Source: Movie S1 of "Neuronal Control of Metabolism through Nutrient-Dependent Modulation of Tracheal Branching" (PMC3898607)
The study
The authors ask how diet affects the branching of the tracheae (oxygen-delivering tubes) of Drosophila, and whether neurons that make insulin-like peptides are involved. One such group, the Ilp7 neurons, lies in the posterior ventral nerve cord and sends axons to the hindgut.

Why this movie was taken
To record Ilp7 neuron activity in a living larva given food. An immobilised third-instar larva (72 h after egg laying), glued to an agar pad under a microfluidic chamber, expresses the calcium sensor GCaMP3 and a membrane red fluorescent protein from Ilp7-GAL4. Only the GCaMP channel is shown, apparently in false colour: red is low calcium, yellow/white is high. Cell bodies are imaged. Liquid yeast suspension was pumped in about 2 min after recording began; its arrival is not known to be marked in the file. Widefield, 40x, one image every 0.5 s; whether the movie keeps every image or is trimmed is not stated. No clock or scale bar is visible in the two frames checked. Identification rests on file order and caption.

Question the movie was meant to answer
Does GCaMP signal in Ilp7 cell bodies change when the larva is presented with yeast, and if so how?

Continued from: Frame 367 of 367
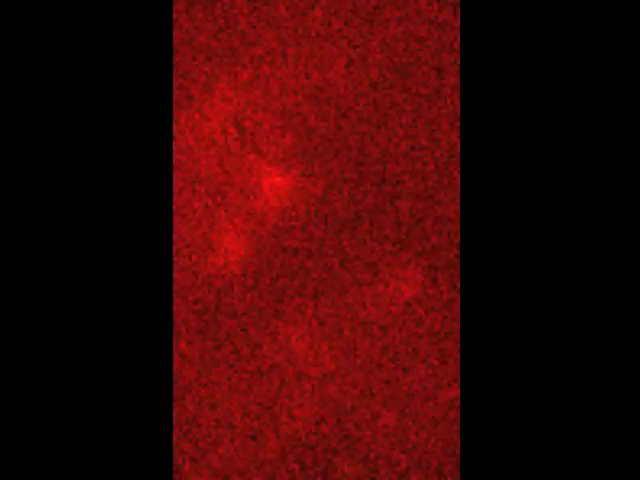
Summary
The Ilp7 neurons are peptidergic cells of the posterior ventral nerve cord, and GCaMP3 reports calcium in their somata, an indirect readout of firing. Times assume 0.5 s per frame with none dropped. From about 9 s (frame 19), before food, two neighbouring somata and a deeper patch fire irregular bouts, probably through shared input, often with the lower soma first. These peak near the top of the scale at 69 to 72 s (frames 139 to 144), then the cells quieten by 85 s (frame 171). Two cells across from them contribute little.

The whole background steps up at 93 s (frame 187), for an unknown reason, and "yeast added" fades in from 93.5 s (frame 188). A bout starting at the same moment peaks at 96.5 s, and the cells across peak about 1 to 1.5 s later. Shared bouts follow about every 8 s, with calcium sustained in both cells across until about 125 s (frame 251) and in one of them until about 139 s (frame 279). By 142 s activity is much weaker, later bouts are modest and mostly one-sided, and all five cells end low at 183 s.

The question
GCaMP signal does change around yeast, so the movie answers partly. Before food, bouts are largely one-sided and already strong (frames 123 and 139 to 144), so one bright soma proves nothing. After the caption, the lower soma reaches the top of the scale (194), only slightly above its pre-food best, but the patch cell rises far more than before, the cells across are recruited (196 to 202), and all five are active together at 213. A diffuse glow beyond the cells across builds at the same time. The response fades by 286 and is not regained by 367. Breadth and persistence are the best evidence; peak height is weaker. The cells across do not narrow as they brighten, so refocusing explains little of their gain. The study's hypoxia movie, of the same cell type, also shows separate spontaneous bouts before the stimulus. There, recruitment of all visible cells under low oxygen is stronger and more sustained, and ends after oxygen returns. Wide recruitment is therefore not unique to food. The background step at 187, possible stimulation by flow and a single larva prevent attributing the change to yeast, or timing its true delay.

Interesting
1. The active trio fires in irregular bouts without food, and after yeast they become more regular, near 8 s apart. This could reflect motor or gut-related circuits, or intrinsic excitability. The larval motor neurons that drive the hindgut cycle more slowly, about every 38 s (PMC4244571). I am fairly sure of the bouts, unsure of their source. Silencing synaptic input, or recording an isolated nerve cord, would test this.

2. The cells across barely join before food, then stay bright while the trio collapses at frame 220. They may be a subgroup with a higher threshold and longer firing or slower calcium clearance. Ilp7 neurons are known to be mixed: in adults only about half innervate the hindgut (PMC3038267). I am moderately sure of the different time course, but not of its cause. Volumetric imaging normalised to the red membrane marker, with buffer-only flow, voltage recording and tracing of each axon, would separate these.

3. The haze joining the trio sometimes falls before the lower soma (frames 92 to 94), though at 251 to 255 they fall together. Neurites may clear calcium faster, or activity may differ between compartments. My confidence is low because widefield light mixes depths. Confocal or two-photon imaging of neurites and hindgut terminals, with a peptide-release reporter, could test this and show whether bouts cause secretion.

